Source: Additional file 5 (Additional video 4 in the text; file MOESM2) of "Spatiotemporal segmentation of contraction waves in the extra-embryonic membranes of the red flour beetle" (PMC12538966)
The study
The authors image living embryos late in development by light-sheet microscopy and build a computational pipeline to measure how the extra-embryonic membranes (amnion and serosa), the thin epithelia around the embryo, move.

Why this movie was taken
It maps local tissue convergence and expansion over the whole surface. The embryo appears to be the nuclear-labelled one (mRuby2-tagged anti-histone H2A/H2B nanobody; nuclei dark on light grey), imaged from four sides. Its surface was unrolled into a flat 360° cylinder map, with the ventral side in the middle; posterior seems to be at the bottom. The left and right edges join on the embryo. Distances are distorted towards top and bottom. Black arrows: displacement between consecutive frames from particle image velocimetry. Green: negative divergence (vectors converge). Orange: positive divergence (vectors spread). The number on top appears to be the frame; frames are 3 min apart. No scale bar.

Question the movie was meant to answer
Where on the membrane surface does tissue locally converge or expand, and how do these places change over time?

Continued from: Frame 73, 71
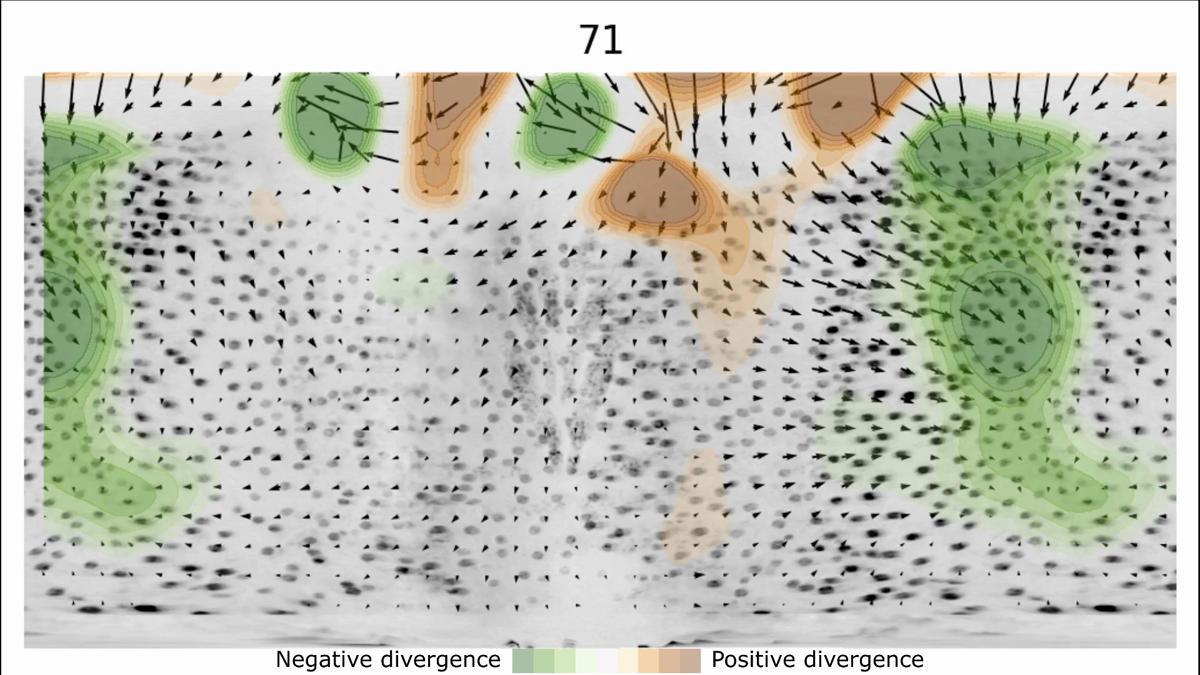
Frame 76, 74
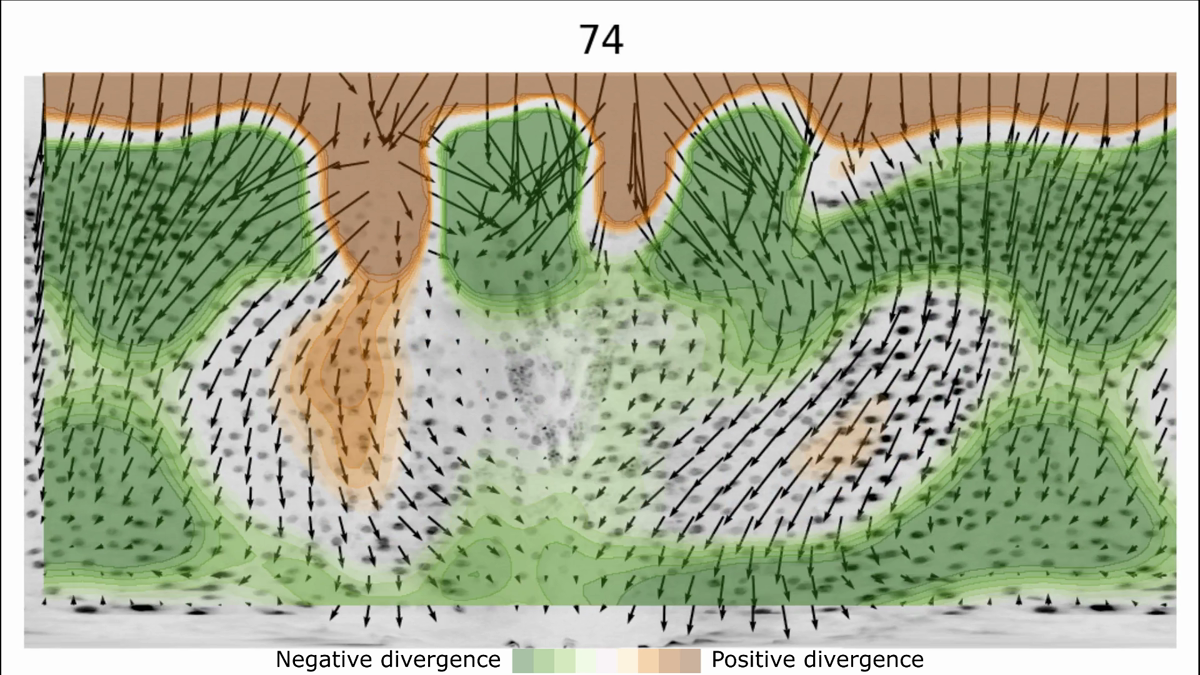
The membrane has entered a fifth surge, and the anterior tissue now travels with it. The flow nearly paused at 72, except on the flank that stopped first, where tissue was already streaming ventrally and posteriorly and crowding beside the V. By 73 both flanks streamed that way and tissue gathered around the posterior end. By 74 the anterior dorsal membrane rushes posteriorly too.

In the fourth surge a stretched band lay ahead of the posterior belt. Now stretching on the trunk is mostly confined to the two flanks, while anterior dorsal tissue bunches up. This fits an anterior end no longer pressed against the eggshell and free to be drawn back with the surge. It need not mean a torn membrane: in side-view projections, membrane nuclei still enclose the head, whose tip lies about 24 µm behind its position at 67. The V is blurring, especially anteriorly, so the embryo may also be shifting or compressed.

The surge began about 27 minutes after the fourth, so pulsing continues after the retraction, and the dorsal narrowing at 71 was probably partly recoil. Vectors crossing the nearly empty anterior ventral area remain unreliable.

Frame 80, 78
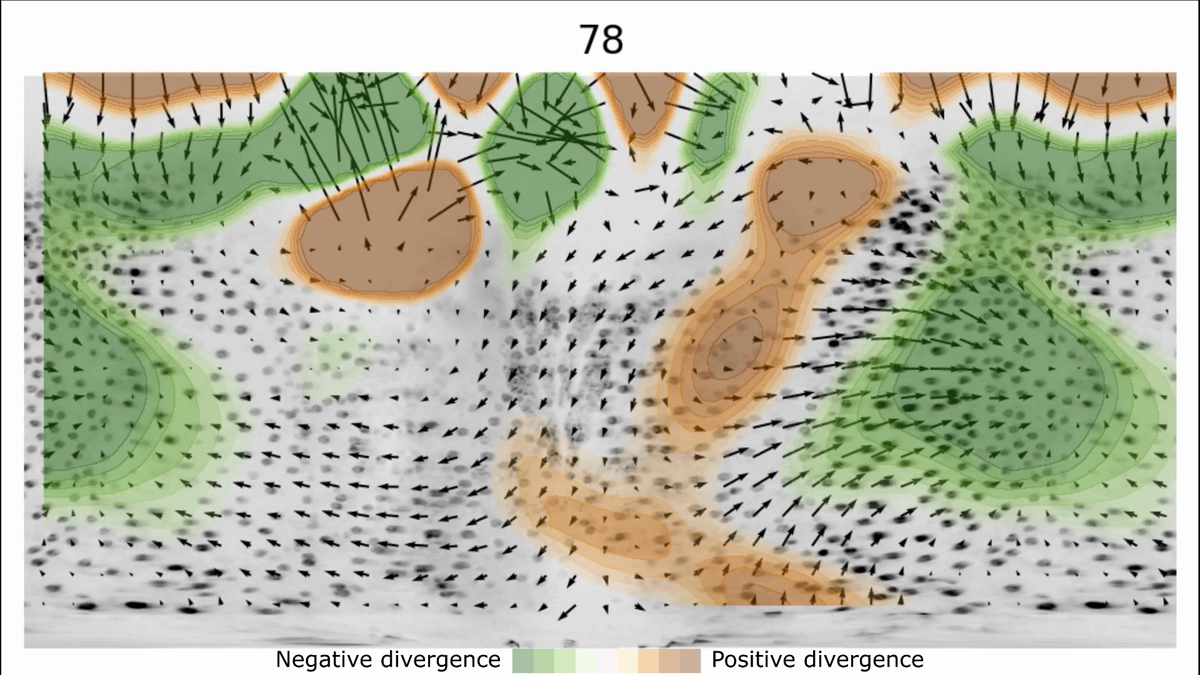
The fifth surge has turned into a recoil, while the embryo's wrapped front end has drawn still farther from the eggshell. The surge lasted through 75, with the opposite flank reversing first. By 77 both flanks streamed dorsally, spreading the posterior ventral side. By 78 the opposite flank has slowed, but the flank that surged fastest at 74 keeps moving dorsally.

Dark, crowded nuclei line an oblique front on the anterior part of this flank, with sparse, faint nuclei ventral to it. The front looks like a torn edge, but nuclei on this flank have looked darker than the ventral ones since the start, so contrast exaggerates it. Side-view projections show the membrane continuing across it and over the head. The crowding more likely marks a sheet compacted as the front end narrows; the spreading strip beside it is probably stretched membrane or lies over empty space.

In the projections the covered tip lies about 34 µm behind its position at 67, much of the latest shift coming with this surge. That explains why the anterior dorsal nuclei lie farther posterior on the map. Rows of embryonic nuclei around the V are clearer, but that alone does not mean they are uncovered.

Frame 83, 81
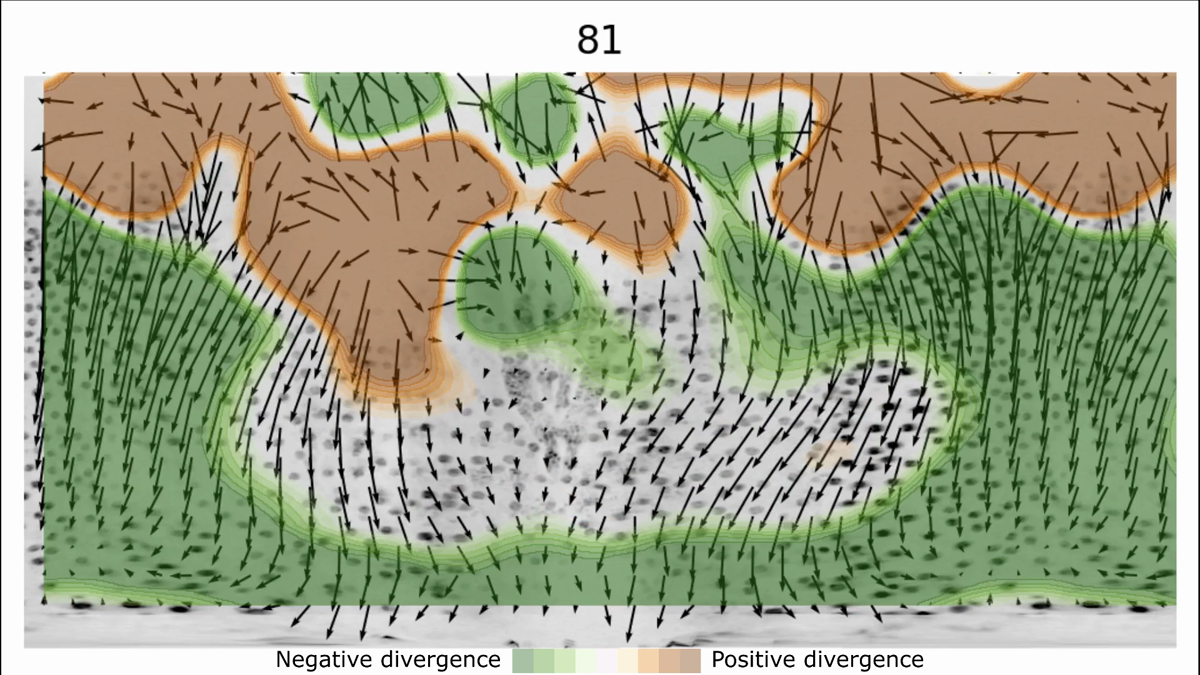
The membrane has entered a sixth surge, and it is now being swept posteriorly almost as a whole. The recoil faded at 79, when one flank already moved ventrally and posteriorly. By 80 both flanks and the dorsal sheet streamed posteriorly, and at 81 long vectors bring tissue together across the dorsal trunk and around the posterior end.

The anterior map is increasingly bare because the wrapped front end has withdrawn inside the eggshell, its tip now about 37 µm behind its position at 67 in side-view projections. Membrane nuclei still enclose the head there, so no opening is established, and anterior spreading over untrackable space should not be read as stretched tissue. The dark, crowded nuclei on the opposite flank have moved posteriorly, again with the sheet rather than as a free edge.

The V has also shifted a few micrometres posteriorly and blurred, so serosal contraction is probably pressing the embryo back, though embryonic shortening could add to it. Surges 3–6 began roughly 33, 27 and 20 minutes apart, reviving the shortening-interval idea that I rejected at 65. Such repeated, increasingly frequent loading might help to break the membrane, but this is a guess.

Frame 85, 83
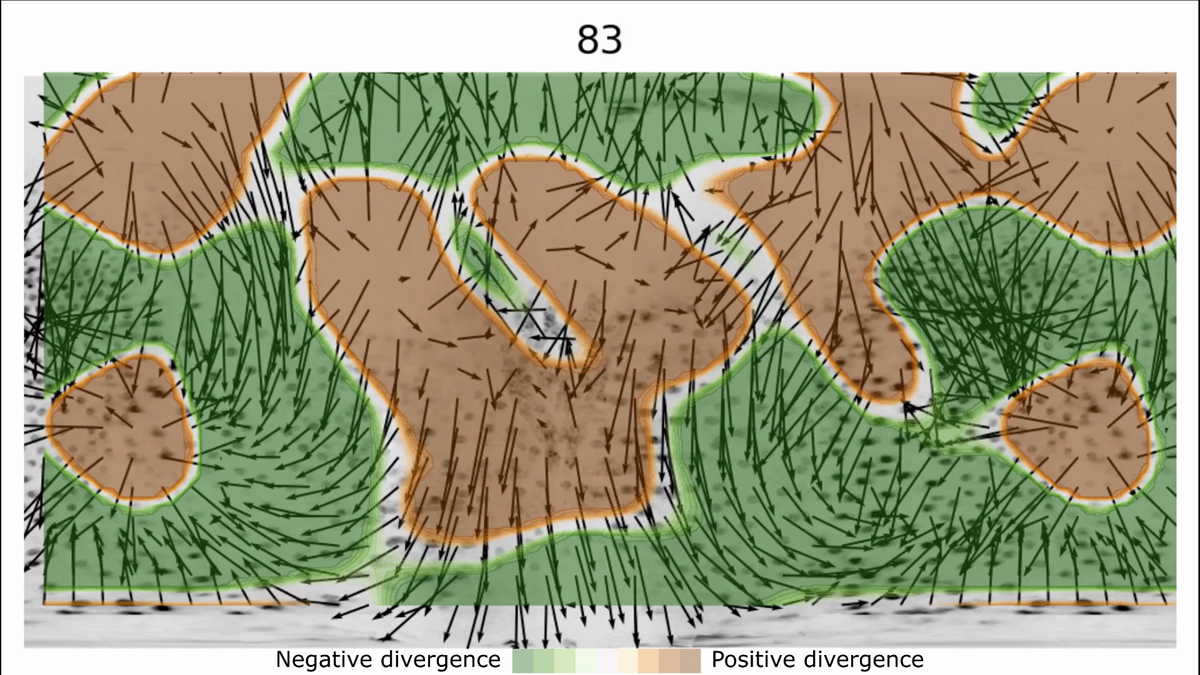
The membrane has ruptured at the front, and the serosa is snapping back over the head onto the trunk. In side-view projections, head appendages first poke out on the anterior ventral side at about 82. Over the next interval the head end springs forward about 25 µm, while the membrane nuclei over the anterior dorsal side thin sharply. This fits the known anterior-ventral rupture, after which the tissues clear the head within 4–8 minutes (PMC4786423).

From 82, posterior dorsal tissue moves anteriorly while anterior dorsal tissue moves posteriorly, so the sheet gathers on the back from both ends. The ventral membrane keeps streaming posteriorly without rebounding, and by 83 it curves around both posterior flanks toward the back. Its ventral part spreads, as expected if its posterior is pulled faster than its anterior.

Dark nuclei crowd densely on the anterior dorsal trunk, fitting a sheet that shrinks and thickens, probably through actomyosin. Crossing vectors there suggest tracking failure, so the strong convergence values, and perhaps the spreading dorsal island behind them, are uncertain. Embryonic tissue near the V begins moving anteriorly, opposite to the membrane: the compressed embryo is probably recoiling as it slips free.

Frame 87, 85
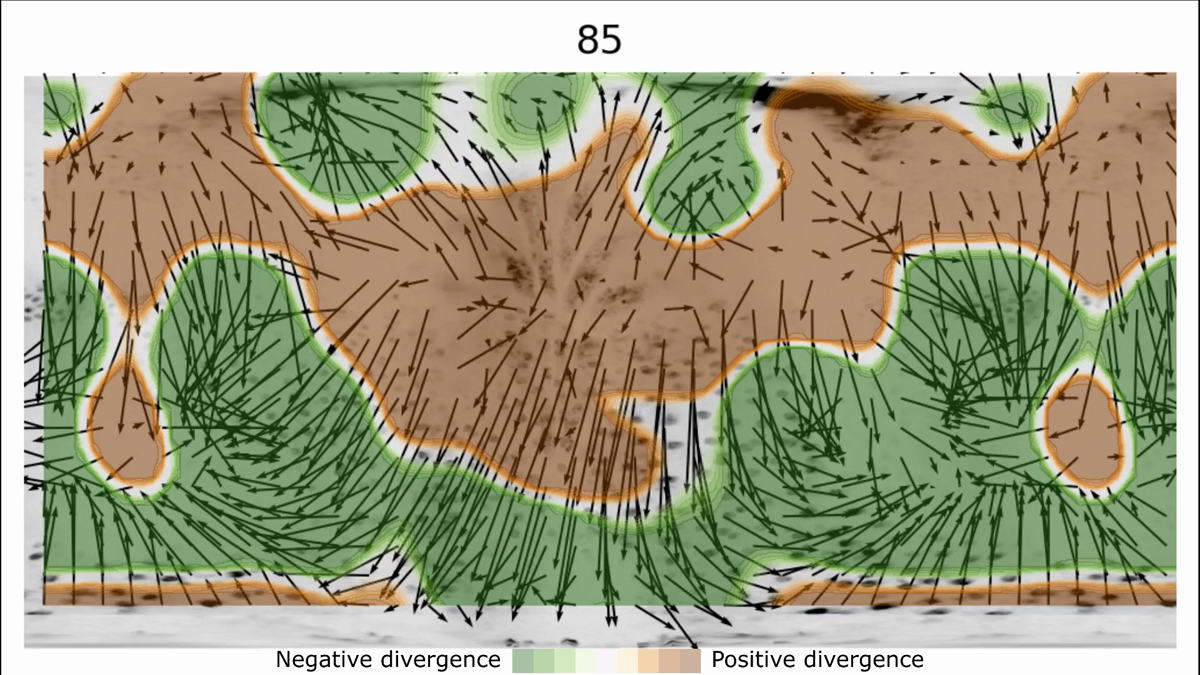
The serosa's withdrawal is now sustained: the ventral membrane has streamed posteriorly since 80 without the rebound that ended every earlier surge, which supports irreversible contraction. Both flanks feed tissue around the posterior sides toward the back, where anterior and posterior flows meet. Convergence now occupies most of the posterior half, while the spreading dorsal island shrinks, as expected if the sheet is collapsing onto the dorsal side. Membrane nuclei have cleared from the head and anterior trunk; in side-view projections the free anterior dorsal edge now lies about a third of the way back along the embryo.

Meanwhile the embryo keeps moving anteriorly. Its compact ventral nuclei lie farther forward, with streaks fanning out from them that are probably the legs. Dense dark tissue near the anterior pole since 84 is the freed head returning to the front of the shell, though the map smears its shape. Vectors around the V therefore part in opposite directions: much of this spreading probably records membrane and embryo separating, not a stretched epithelium. Elastic recoil of a body no longer compressed by the membrane could move the embryo forward, but its own muscles could also contribute.

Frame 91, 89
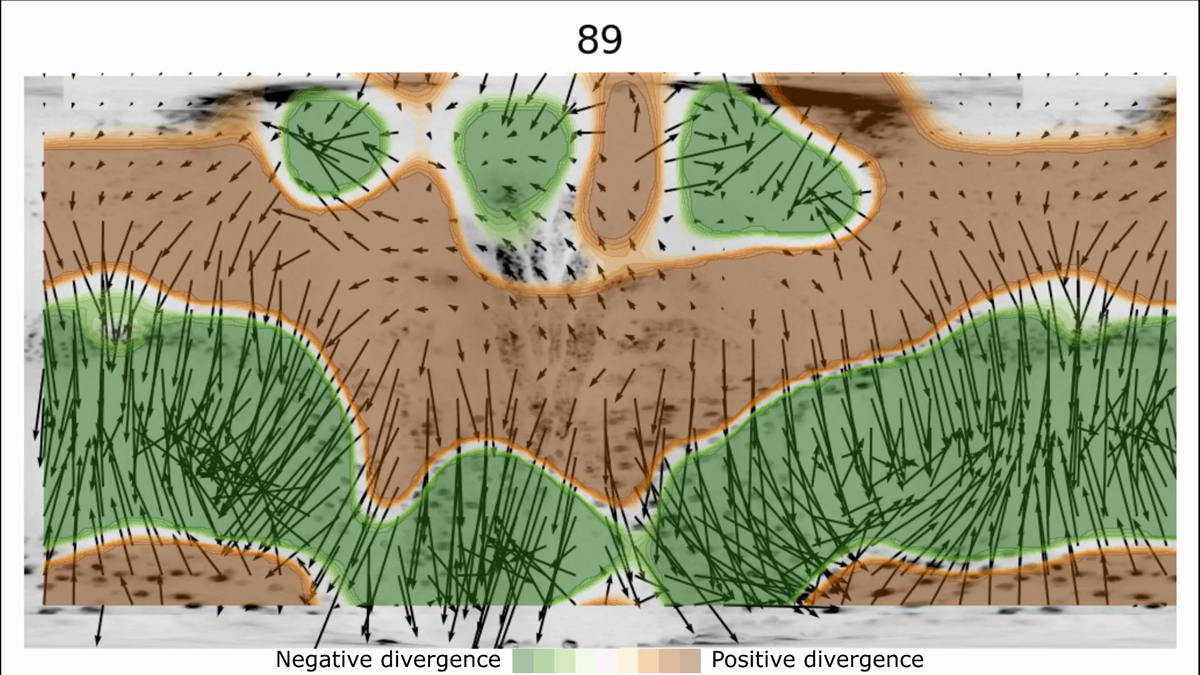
The serosa is collapsing as one coordinated sheet: converging patches have merged into a continuous belt around the posterior half, and the spreading dorsal island vanished by 86. Anterior and posterior flows meet head-on across the back, while flank tissue curves dorsally into that zone. The crowded nuclei at the anterior dorsal margin and the ventral nuclear front both retreat posteriorly, leaving more of the trunk clear of membrane nuclei. This fits a free-edged sheet contracting, probably through actomyosin, with no rebound since 80.

The posterior dorsal strip increasingly spreads, so membrane there is probably stretched as tissue ahead of it pulls it forward. By 89 vectors cross over one flank and the posterior ventral side, so the local pattern there is unreliable.

The embryo, now more exposed, shows paired rows of compact nuclei along the ventral midline, probably appendages or segmental tissue. Its foremost cluster edges farther forward, but slow anterior vectors suggest its advance is easing while the membrane keeps moving.

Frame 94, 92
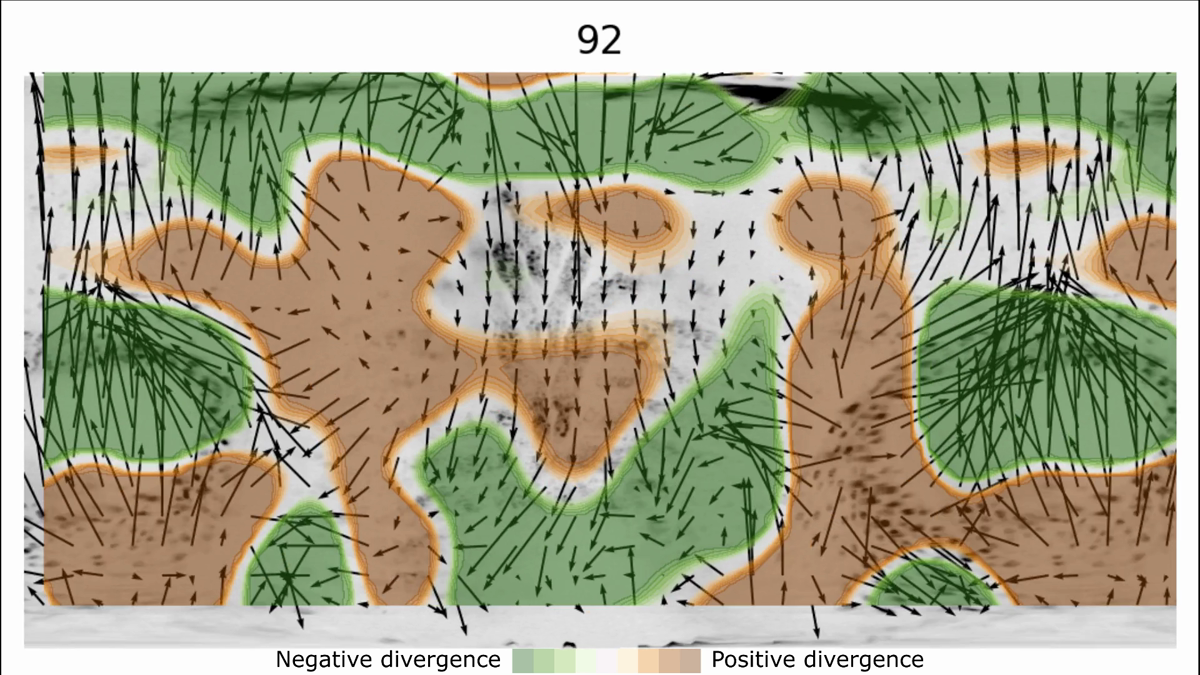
The serosa is now compacting onto the back, and the dorsal flow has changed direction: the head-on collision seen at 89 has become anterior transport. Anterior dorsal tissue stalled and turned at 90; by 91–92 nearly the whole back moves anteriorly. The continuous converging belt has broken up, leaving a strong dorsal patch fed from both flanks and from the posterior. Large membrane nuclei have largely left the ventral side, and those on the flanks lie in streaks leading toward this patch. This fits a contracting sheet being drawn into a dorsal mass; in other work, the withdrawn serosa compacts into a dorsal organ at the widest part of the back and degenerates there (PMC3828757). Crossing vectors there make local values uncertain.

Embryonic tissue on the ventral side now drifts posteriorly at 91–92, so the forward advance I described at 85–89 was not sustained. Opposite dorsal and ventral flows suggest that the embryo may also be pitching, but rigid rotation cannot explain flank tissue converging on the back. Convergence near the anterior pole is distorted by the map.

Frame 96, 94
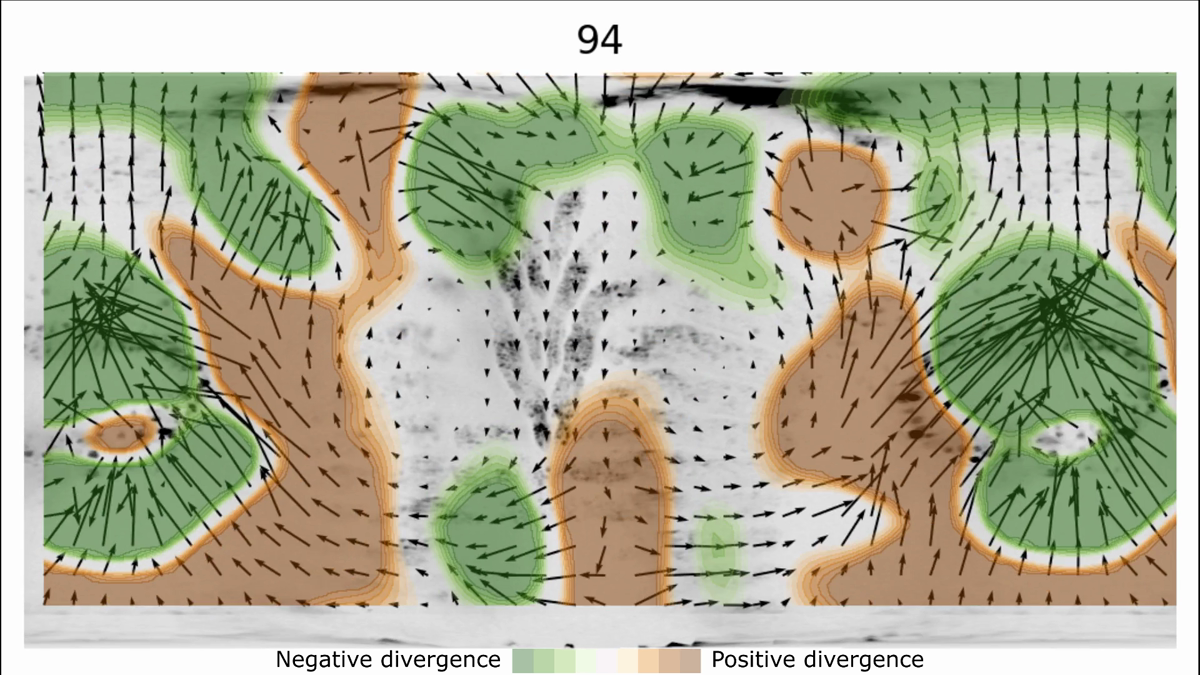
The serosa is now condensing into a compact mass on the back, leaving the embryo's ventral side almost free of membrane nuclei. In these 6 minutes the large nuclei have largely cleared from the posterior back and the flanks. Side-view projections show the rear edge of the sheet springing forward by roughly 70–80 µm, like the rapid clearing of the abdomen known from other work (PMC4786423). Few large nuclei are visible on the map, in dark clumps around the dorsal convergence zone, because the mass sits in a dip of the back, partly off the mapped surface. Posterior dorsal tissue, which was spreading at 92, now converges into that zone too, as expected if actomyosin contraction is hauling in the last of the sheet. Crossing vectors still make the convergence peak uncertain.

The embryo drifted posteriorly through 93 and nearly stopped by 94, while flank tissue kept moving dorsally, so pitching is not the main cause. The ventral V now resolves into tapered, nucleus-rich legs separated by clefts. Posterior ventral tissue parts at the midline toward both flanks. This may be amnion, or body wall drawn dorsally behind the serosa as the back begins to close; nuclei alone cannot distinguish them.

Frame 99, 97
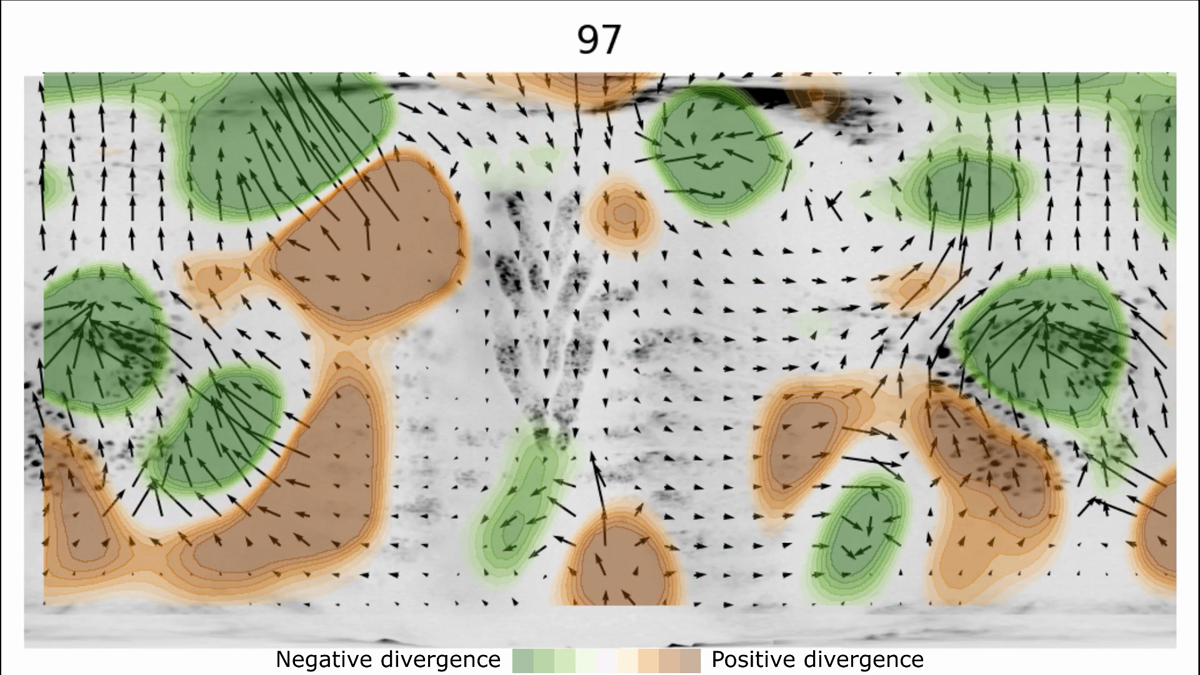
The withdrawn serosa is now compacting as a discrete dorsal mass, while the tissue pull around it eases. Over these 9 minutes the two broad dorsal convergence zones shrink to one main patch with a smaller one on a posterior flank, and flow over much of the posterior surface weakens. Dark, closely packed nuclei now crowd in and just behind the main patch. This suggests that serosal cells are being squeezed into less surface, probably by actomyosin, as in dorsal organ formation.

Many of these nuclei appear on the map where few were visible at 94. In side-view projections the packed mass already lay there, sunk below the mapped surface, so it is becoming better sampled rather than newly arriving. The posterior back behind it has truly cleared. A paler centre within the dense rim has filled in since 94, as expected if the folded edges close over the middle. Spreading among the rear nuclei may mean that those ahead are pulled in faster.

Flank tissue still moves dorsally, consistent with amnion or body wall following the serosa, but the ventral midline parting has narrowed. The legs barely move and remain well resolved. Long vectors near the anterior pole remain doubtful.

